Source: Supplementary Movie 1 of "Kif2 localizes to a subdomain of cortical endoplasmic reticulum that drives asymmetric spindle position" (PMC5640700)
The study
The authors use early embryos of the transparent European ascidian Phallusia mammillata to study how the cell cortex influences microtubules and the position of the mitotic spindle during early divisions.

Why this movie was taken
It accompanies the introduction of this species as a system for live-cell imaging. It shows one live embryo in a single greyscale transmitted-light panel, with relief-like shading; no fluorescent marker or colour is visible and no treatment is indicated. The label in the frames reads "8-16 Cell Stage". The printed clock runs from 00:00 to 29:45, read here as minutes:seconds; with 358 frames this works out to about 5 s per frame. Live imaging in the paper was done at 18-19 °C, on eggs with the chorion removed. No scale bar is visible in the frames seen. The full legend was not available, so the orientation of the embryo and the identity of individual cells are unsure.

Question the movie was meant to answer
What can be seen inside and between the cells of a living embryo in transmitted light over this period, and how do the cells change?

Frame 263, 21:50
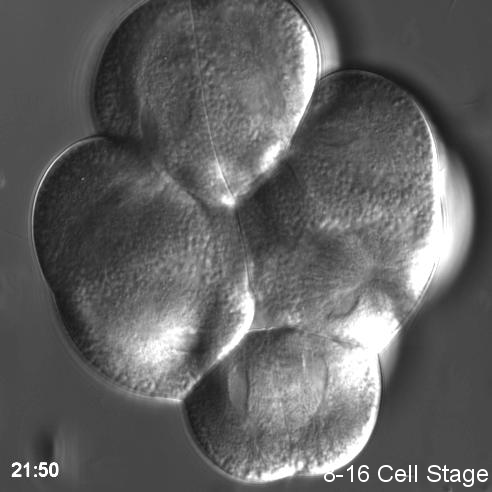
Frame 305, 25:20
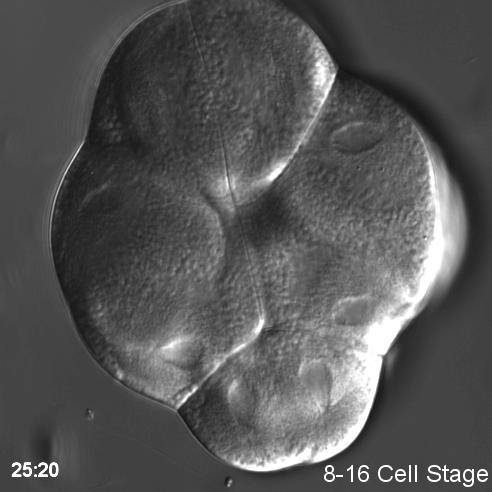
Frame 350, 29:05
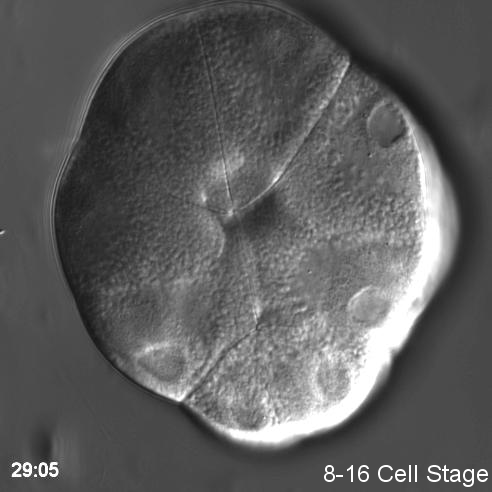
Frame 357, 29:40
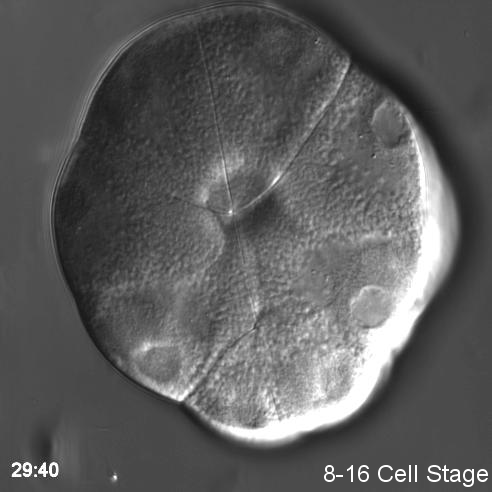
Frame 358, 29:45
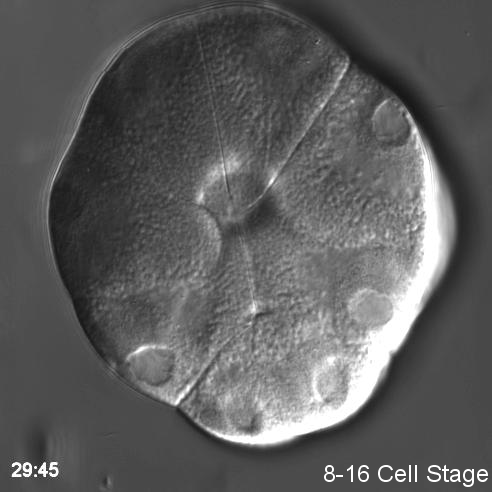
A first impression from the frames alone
Interphase nuclei in several sixteen-cell-stage daughters move outward to the margin instead of centring. Seen: from about 23:45 the nucleus of the clearer outer coarser-grained daughter travels gradually to the free cortex. Both large posterior daughters' nuclei also shift away from the midline toward their flanks, as mirror images, and all three end against the margin. Established: in another ascidian (Halocynthia), nuclei of sixteen-cell-stage mesendoderm cells migrate toward the future mesoderm-forming side, which carries Not mRNA with them and separates germ-layer fates. Inference: this may be the same fate-related migration, seen label-free in Phallusia. My notes treated it only as nuclear rounding near the cortex. Compaction changes the outline and focus drifts, so part of the shift may be passive.

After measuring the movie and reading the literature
Nuclei move toward the outer edge after division
In one filmed sea squirt embryo, all five nuclei that could be followed on the yolky side at the sixteen-cell stage ended nearer the outer edge as the embryo rounded up, partly carried by surrounding material, and the cause was not tested.

The tests that would decide why these nuclei move (inhibitors, Not mRNA, 3D tracking) are absent from the opened movies, so cause and fate are untested.

Nuclear position matters in ascidian embryos: a Halocynthia paper, known here only by its title and one citing sentence, reports that polarised PI3K activity guides nuclear migration in the mesendoderm. The first reader saw three nuclei drift to the free edge of a 16-cell Phallusia embryo and proposed the same process.

The drift is real but uneven. I could follow 5 of 8 vegetal nuclei, and 5 of 5 end nearer the margin. Right A5.2 goes from 62 to 27 px and is the only one of the three named nuclei that abuts the rim. Left B5.1 goes from 65 to 34 px. Right B5.1, its mirror partner, gains only 10 px, against a saturated edge. Yolk also flows outward while the embryo compacts: A5.2 moves about three times as far sideways as the texture around it and left B5.1 about twice, but right B5.1 hardly more (23 against 18.5 px). So 2 of 3 outrun their surroundings. Early margins are loosely outlined and texture tracking slips, so the ratios are approximate.

Movie 3 supports the end state in another embryo: dark nuclei lie at the rim in right A5.2 and right B5.1, 2 of 6 non-germline vegetal cells, by 10-14 min. They enter one confocal plane, so their paths are not seen. Movie 2 stops before compaction with visible nuclei still inside, consistent with a link to compaction but not a test of it.

The fate reading faces a specificity problem. Both germline B5.2 nuclei also end nearer the margin, and at the 8-cell stage 2 of 2 B4.1 nuclei in Movie 8 move from 89 to 53 and 80 to 51 px from it before partly returning to 72 and 61 px. Yet these cells carry the centrosome-attracting CAB, which could explain them separately. The non-CAB evidence at the 8-cell stage is one A4.1 nucleus compared across planes. I therefore hold a general relocation as only modestly favoured (45%), with stage-specific fate migration at 30% and passive carriage at 15%.

The source paper pictures the end state (Fig. 2a, 2b) but does not describe it in the passages read; Figs 4-6 and the Supplementary Information PDF were not opened. What is left as new is small: a label-free example in Phallusia and the lead that a similar movement occurs one cycle earlier.

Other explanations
1. Stage-specific, fate-related migration as reported in Halocynthia: about 30%. For: right stage and direction; A5.2 and B5.1 are mesendoderm (established lineage). Against: outward movement also in 8-cell B4.1 (2 of 2) and in germline B5.2 (2 of 2), though both carry the CAB; no fate readout.
2. Passive carriage by compaction and flow as the sole cause: about 15%. For: all three annuli of A5.2 and B5.1 move the same way as their nuclei; B5.1 right 23 against 18.5 px; Movie 2 shows neither compaction nor visible nuclei at the margin. Against: A5.2 right 45 against 14.5 px; B5.1 left 25 against 11.6 px; B5.2 nuclei move opposite to their surrounding texture.
3. Focal drift, tilt or nuclear rounding as the sole cause: about 5%. For: frame jumps, and a flat lens becomes a disc. Against: gradual tracks, near mirror displacements of the B5.1 pair, and rim nuclei in another embryo.
4. CAB attraction accounts for the posterior germline cells, with separate causes in A5.2 and B5.1: about 5%. It fits B5.2 but not the lateral movement of A5.2 and B5.1.

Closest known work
Nearest paper opened: PMC8691831 (passages), on unequal division in early ascidian embryos; it cites Takatori et al. 2015 for a cortical PI3K gradient in Halocynthia and lists its title. Same: vegetal polarity and spindle positioning in ascidians. Differs: no interphase nuclear migration in the passages read.
Nearest result, not opened: Takatori et al. 2015, Developmental Cell, 'Polarization of PI3K Activity Initiated by Ooplasmic Segregation Guides Nuclear Migration in the Mesendoderm'; not found by searches. Its details, and the earlier Not mRNA report, are recalled only.
PMC5319837 (passages): Phallusia spindle orientation, imaged at 19 C; no such migration in the passages read.
PMC4945153 (passages): mesendoderm gene regulation; search words hit only a reference list.
PMC5640700 (source).
Left as new: a label-free Phallusia example with 5 nuclei in one embryo, and the lead that outward movement occurs also at the 8-cell stage.

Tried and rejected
A splice as the cause: jumps exist, tracks between them are gradual. Purely passive flow: disfavoured for right A5.2 and left B5.1, not excluded for right B5.1. Restriction to 16-cell mesendoderm: weakened, not rejected, because the measured counterexamples (B4.1, B5.2) carry the CAB. Centrosome leading the nucleus: dropped as a claim (1 cell). No automatic DIC segmentation was attempted; hand marks were checked by overlay. The 0-18 px texture test was unusable as a control because it contains the nucleus.

